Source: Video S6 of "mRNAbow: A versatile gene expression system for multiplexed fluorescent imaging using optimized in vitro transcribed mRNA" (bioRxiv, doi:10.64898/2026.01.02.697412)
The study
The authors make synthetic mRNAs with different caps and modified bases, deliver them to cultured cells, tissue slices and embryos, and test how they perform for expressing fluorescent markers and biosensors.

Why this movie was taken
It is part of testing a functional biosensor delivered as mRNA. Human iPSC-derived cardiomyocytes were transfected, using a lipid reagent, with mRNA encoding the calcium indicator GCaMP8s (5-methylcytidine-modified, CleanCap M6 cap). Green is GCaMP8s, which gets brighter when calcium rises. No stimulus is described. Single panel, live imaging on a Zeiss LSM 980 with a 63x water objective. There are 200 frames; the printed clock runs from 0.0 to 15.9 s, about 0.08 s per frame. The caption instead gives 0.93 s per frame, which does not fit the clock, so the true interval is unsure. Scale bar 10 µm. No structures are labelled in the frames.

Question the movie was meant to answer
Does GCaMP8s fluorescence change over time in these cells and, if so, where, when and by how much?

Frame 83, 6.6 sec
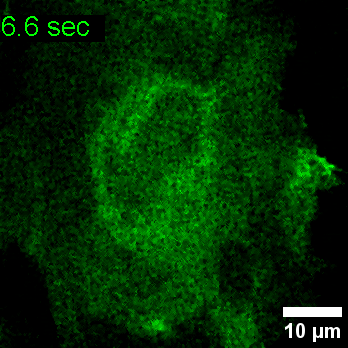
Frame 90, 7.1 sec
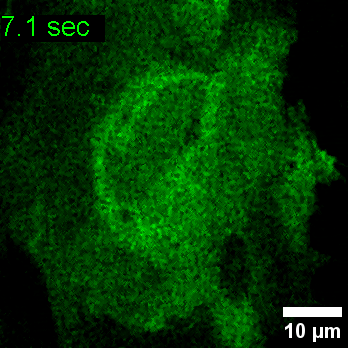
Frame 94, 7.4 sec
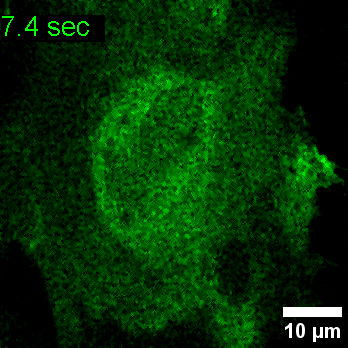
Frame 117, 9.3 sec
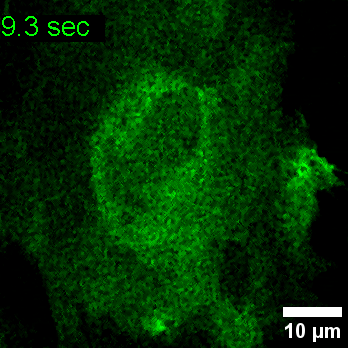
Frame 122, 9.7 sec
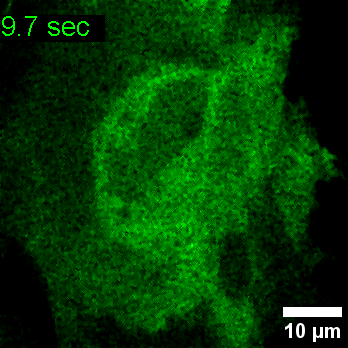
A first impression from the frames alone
Equally bright early releases fail and do not reset the rhythm. Seen: foci at about 5.4, 8.6-9.0, 11.4, 11.8 and 13.6 s die without a cell-wide rise, though those at 5.4 and 11.4 s are about as bright as foci that precede beats. The following beats still come about 2.6-2.8 s after the previous one. The fifth beat is on time although no margin focus immediately precedes it. Inference: the beat is timed by something other than the patch, or the patch matters only late in the cycle when the membrane is near threshold. This argues against a simple 'focus triggers beat' model.

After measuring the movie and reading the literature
Early calcium flickers fail to trigger heart-cell beats
In one beating human stem-cell-derived heart-cell recording, one edge releases small bursts of calcium between beats; two bursts that came early, about as bright as those just before beats, died out without a beat, and the next beat still came within about 80 milliseconds of its usual time.

What could not be tested comes first: there is no voltage, no drug, no local stimulation and only five complete cycles in one field. Cause is therefore untested, and no phase-response curve can be drawn.

Seen: the recording holds six beats. Between them, spots on and just inside the lower margin release calcium locally. Two early releases, at frames 68 and 144, stand far above background (peaks 147 and 134; maximum of 92 focus-free frames 55) and are brighter by peak than three of the five releases nearest a beat, though dimmer than the two brightest. Both fail: distant cytoplasm does not rise, whereas a beat raises it 43 units, and the next beats come 16 and 8 frames later. Weaker early releases also fail, so that four of five cycles contain one, but those at 108, 111 and 178 are close to background.

The intervals are 34.4, 33.1, 33.9, 34.0 and 33.9 frames, while the last margin release leads its beat by anything from 0.9 to 8.3 frames. Beat five has no margin release in the seven frames before it, although an inner spot fired at frame 148. In six of six beats the far area follows the lower interior by 35-60 ms, too fast for a usual calcium wave, so the beat is probably electrical (inference). No strong release occurs before phase 0.45, though 35% of tested frames lie there (0 of 10, P about 0.013 if independent), as expected if the store must first refill (inference).

Against the reader's inference: 'no reset' holds for the two strong early releases, but 'no effect' is not shown. The cycle with the earliest strong release is about 80 ms short in all five regions. Over five cycles, earlier or larger early release goes with a shorter interval (r -0.74, -0.76 and 0.85; p 0.15, 0.13 and 0.05). The last depends on leaving out a weak focus at frame 36, and a dropped frame could produce the short interval. The release may thus nudge the rhythm, as part of a coupled clock, or not matter; neighbours may drive the beat, since plating was dense.

The paper says only that sparks 'often preceded the main transients'; its Fig. 4 trace does not resolve early foci. The nearest known work reports releases from half-cycle, some of them ending without a transient, in rabbit sinoatrial cells (PMC3695077), and same-site sparks unrelated to transients in human iPSC cardiomyocytes (PMC3567046). Seven searches found no test of early releases against the next beat in these cells. This is a new case of a known kind; no other movie of the paper can repeat it.

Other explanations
1. Coupled calcium/membrane clock: the release ensemble, not one focus, nudges timing. About 45%; a special case of the best explanation. For: a margin focus within 3.4 frames of 5 of 6 beats; all three correlations point to earlier beats after earlier or larger release; same direction in sinoatrial cells. Against: beat 5; p 0.05-0.15; one optical plane.
2. Foci incidental, rhythm driven by cells outside the field. About 25%; also compatible. For: dense plating, 200,000 per cm2. Against: no such cell seen, and the correlations above, weakly.
3. Patch paces the cell and early failures are simply smaller. About 10%. Against: f68 and f144. For: those two are still smaller than f16 and f48, and most other early foci are small.
4. Noise, scan or motion artefact. About 3%: strong foci have peaks 2.4-2.7 times and integrals 6-7 times the background maximum, recur at the same sites, no duplicated frames.
5. For the short third interval only: a dropped frame, about 25%. The deficit is close to one frame, and a diastolic drop cannot be detected.

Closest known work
Nearest: PMC3695077 (opened, passages), rabbit sinoatrial cells. Same: releases begin at about 50% of the cycle, some terminate while others merge into the next transient, individual timing is variable, short cycles have more early releases. Differs: species and cell type, 13.2 releases per cycle, voltage recorded; there the cycle-averaged release period predicts cycle length.
PMC3567046 (opened, passages), same cell type. Same: sparks repeat at one site and are 'not associated with Ca2+ transients or Ca2+ wave propagation throughout the cells'. Differs: sparks about 2 micrometres wide; no phase or interval analysis in the passages read.
PMC5612473 (opened, passages): guinea-pig sinoatrial releases, period coupled to cycle length. PMC8063038 (opened, passages): small disorganised releases in non-firing sinoatrial cells. PMC13466060 (opened, passages): states that local releases couple the two clocks in human iPSC cardiomyocytes; the earlier paper it cites for this was not read. PMC10255768 and PMC3883750 (opened, passages): related automaticity mechanisms, nothing on release phase there.
Left as new: only the example itself, large single-site early releases failing in a human iPSC cardiomyocyte (2 foci, 1 field).

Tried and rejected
1. Beat as a slow calcium wave from the patch: rejected on speed and on far-area lag in beat 5; depends on the raster correction, though without it the lag is still only about 1 frame.
2. Failed foci systematically smaller: rejected for f68 and f144, true of several others.
3. Movement before calcium as evidence of an outside driver: the tip intensity dip looked early, but displacement starts within the upstroke frame.
4. Duplicate frames: none; a dropped frame is not excluded.
5. Refractory statistic of a check: withdrawn and replaced by a check.
6. 'No effect on timing': not kept.
7. Phase correlation failed for a software reason, replaced in a check.

